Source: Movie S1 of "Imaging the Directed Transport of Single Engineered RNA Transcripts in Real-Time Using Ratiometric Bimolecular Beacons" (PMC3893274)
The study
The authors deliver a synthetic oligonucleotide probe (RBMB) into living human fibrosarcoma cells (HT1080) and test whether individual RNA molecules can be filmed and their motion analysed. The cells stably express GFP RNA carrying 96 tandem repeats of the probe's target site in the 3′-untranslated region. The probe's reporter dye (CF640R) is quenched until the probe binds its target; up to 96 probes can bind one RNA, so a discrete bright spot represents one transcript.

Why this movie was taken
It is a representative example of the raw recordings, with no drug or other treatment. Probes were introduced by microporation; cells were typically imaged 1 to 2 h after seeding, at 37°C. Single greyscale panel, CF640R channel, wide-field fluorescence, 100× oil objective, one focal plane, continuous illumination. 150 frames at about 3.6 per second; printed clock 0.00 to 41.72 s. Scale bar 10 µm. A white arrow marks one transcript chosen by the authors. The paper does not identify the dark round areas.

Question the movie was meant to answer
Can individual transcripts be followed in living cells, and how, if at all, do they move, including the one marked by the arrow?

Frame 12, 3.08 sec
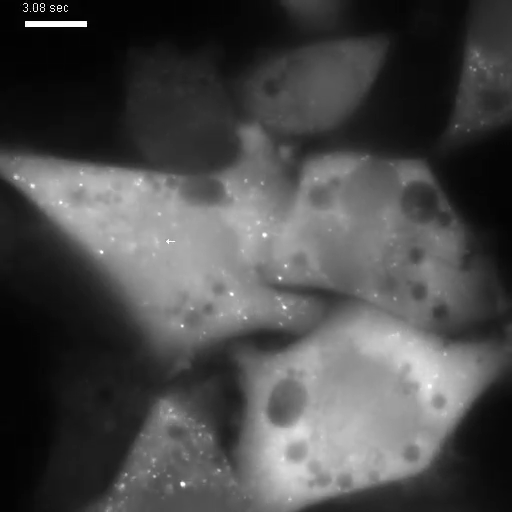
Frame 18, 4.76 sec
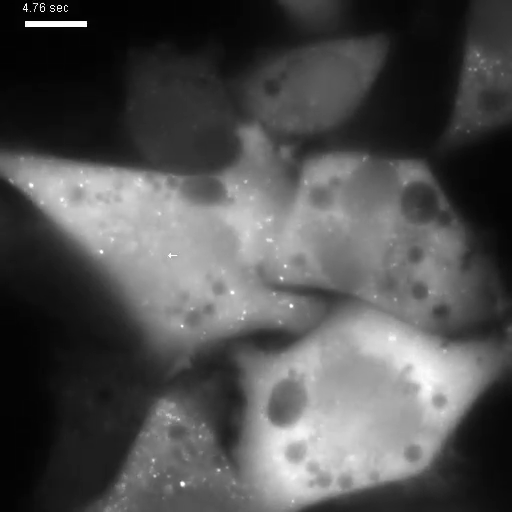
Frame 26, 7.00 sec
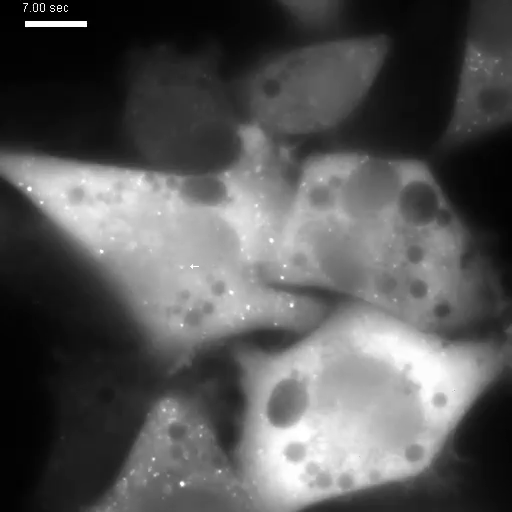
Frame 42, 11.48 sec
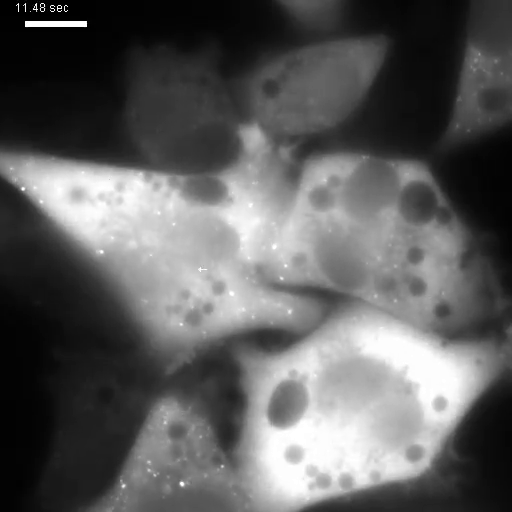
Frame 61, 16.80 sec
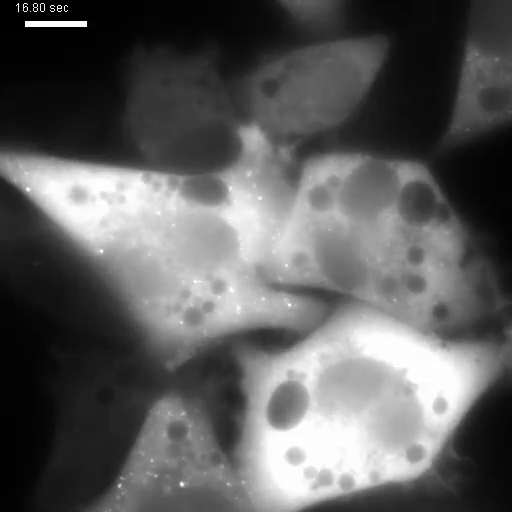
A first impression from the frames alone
The arrowed transcript shuttles out and back and ends close to its start, possibly faster on return legs. Seen: the authors' marker runs outward along a curved perinuclear path, stops, reverses close to its outbound track, runs out again on a diverging course, is lost for about 11 s, then marks a run back to within about 1 µm of the start. Marker speeds from the notes are about 1.4-2 µm/s outward and 2.4-3 µm/s on the way back. Established: kinesin and dynein can alternate on one cargo. Inference: opposing motors, or an RNA hitchhiking on an endosome or lysosome that shuttles around the nucleus, would give repeated use of one track. A GFP mRNA with no known localisation signal shuttling like this would suggest non-specific attachment to motile organelles. Weak points are a faint spot, a hand-placed marker and unproven identity across the gap.

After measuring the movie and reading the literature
Arrowed RNA reverses once; final return is unseen
One labelled RNA ran out beside the nucleus, paused, ran partly back and ran out again at about 2 µm/s, but its final return near the start exists only in the authors' arrow, and the one visible return leg is too short to show that returns are faster.

What this movie cannot test comes first: it has no microtubule, motor or organelle label, no drug control, and only one visible return leg, so cause and speed asymmetry stay open.

The authors' arrow follows an RNA beside the nucleus of the tapering cell. I masked the arrow and looked for the RNA itself. One of the two claimed returns is visible, in one transcript.

The spot sits still for ten frames, leaves at frame 11, is lost at 14-21, and reappears in line to run until frame 28. It pauses, fading, until about frame 43, moves back at 44-47 within a micrometre of its outbound path, is lost at 48-50, and runs out again on a diverging course. Kymographs show each leg as a line. In a search of the cell for steadily moving spots, 22-28 and 50-64 rank first and the return at 44-47 ranks second of 138. A simpler test is less kind: 9% of shifted copies of the full return path match its signal. No arrow ghost explains the legs, and the cell moved only about 0.3 µm or less by frame 64.

The ending is not recoverable. After about 11 s unmarked, the arrow returns at 103-119, but the path at 103-112 ranks 75 of 137. Injected spots of 6-10 grey levels would mostly have shown; only a faint smear appears at 115-118. Bleaching or defocus may hide the RNA. "Ends close to its start" therefore rests on the arrow alone, in a retracting cell whose vacuoles had moved over 2 µm.

The faster return is not established. The arrow suggests 3.1 µm/s; the spot gives 2.2 ± 0.16 over three steps, against 1.77 ± 0.13 and 2.0 ± 0.2 outward. A coarse grid prefers 2.6 against 1.8 and 2.1. The return is nominally fastest, but it is one short leg.

The RNA runs, pauses and partly backtracks at motor-like speed. Opposing motors on one cargo are likely, but inferred; organelle hitchhiking is untested, and a false join between two RNAs is possible at the turns.

None of the five other movies shows a clear out-and-back reversal, though my linker was too insensitive for a strong negative.

The source paper states that several transcripts made sharp changes in direction, citing this movie, with a mean directed speed of 1.5 and maximum of 3.2 µm/s; Figure 2 does not plot this track. In neurons, reporter RNA without a localisation signal also moves both ways and can switch (PMC6639396). The confirmed part is reported and ordinary; the new parts are unsupported.

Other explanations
1. RNA carried by an endosome or lysosome (about 10-15% as the specific cause; overlaps the main account; untested). For: such organelles move fast and reverse. Against: no marker; the pixels cannot separate this from direct motor binding.
2. Two transcripts joined by the arrow at frames 31-43 or 48-51 (about 20% for at least one false join). For: spot amplitude falls from about 15 to 4 in the stop and the spot is missing in 48-50. Against: a faint line persists at the stop and the lines meet.
3. The last leg (103-119) is another particle or guesswork (about 60%). For: nothing above background in 103-112, only a faint smear at 115-118, after about 11 s unmarked. Against: the authors may have seen it in uncompressed data.
4. Cell movement made the runs. Excluded for frames 1-64: nucleus under 0.1 µm, vacuoles about 0.3 µm. It could supply up to about 1.3 µm in 103-119.
5. Compression ghost of the arrow. Rejected for all three visible legs: most frames have no earlier arrow overlap.
6. True faster returns (under 10%). For: return 1 is nominally fastest, about two standard errors above run 1 and 2.6 on the coarse grid. Against: about one standard error from run 2, and n is one leg of three steps.

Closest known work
Nearest: PMC3893274 (source, opened): same movie; reports sharp changes in direction and a mean directed speed of 1.5 µm/s. Left over: direction-resolved speed and return to start, neither supported here.
PMC6639396 (opened by keyword): in neuron dendrites, reporter mRNA carrying only MS2 repeats moves equally in both directions (48.9% anterograde), and some granules pause, restart or switch direction. Same: bidirectional transport with switches, without a localisation signal. Differs: neurons and MS2 labelling.
PMC8594469 (opened by keyword): KIF1C carries Net1 reporter mRNA at 2.6 µm/s; back-and-forth KIF1C motility is discussed. Differs: localised mRNA, runs toward protrusions.
PMC5431543 (opened by keyword): no matching passage.
PMC2585615 (abstract only): oskar mRNA moves along microtubules in all directions.
PMC10662051 (abstract only): vesicles with purified dynein and kinesin-3 show runs, pauses and reversals.
PMC12852828 (abstract only): review of mRNAs hitchhiking on endosomes and lysosomes.
The GFP-MS2 study cited as ref. 14 was not found and is known only through the source's text.

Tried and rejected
A Viterbi path search was drawn to static bright structures and failed even on run 1; started at frame 47 it followed run 2 within 0.9 µm. The capped velocity search gave many ties and was replaced by an uncapped one. Automatic linking in S1-S3 missed the known reversal and is not a true negative. Marker speeds were set aside for spot positions. In frames 14-18 the detector locked on to an unrelated nearby spot, so those positions were not used.

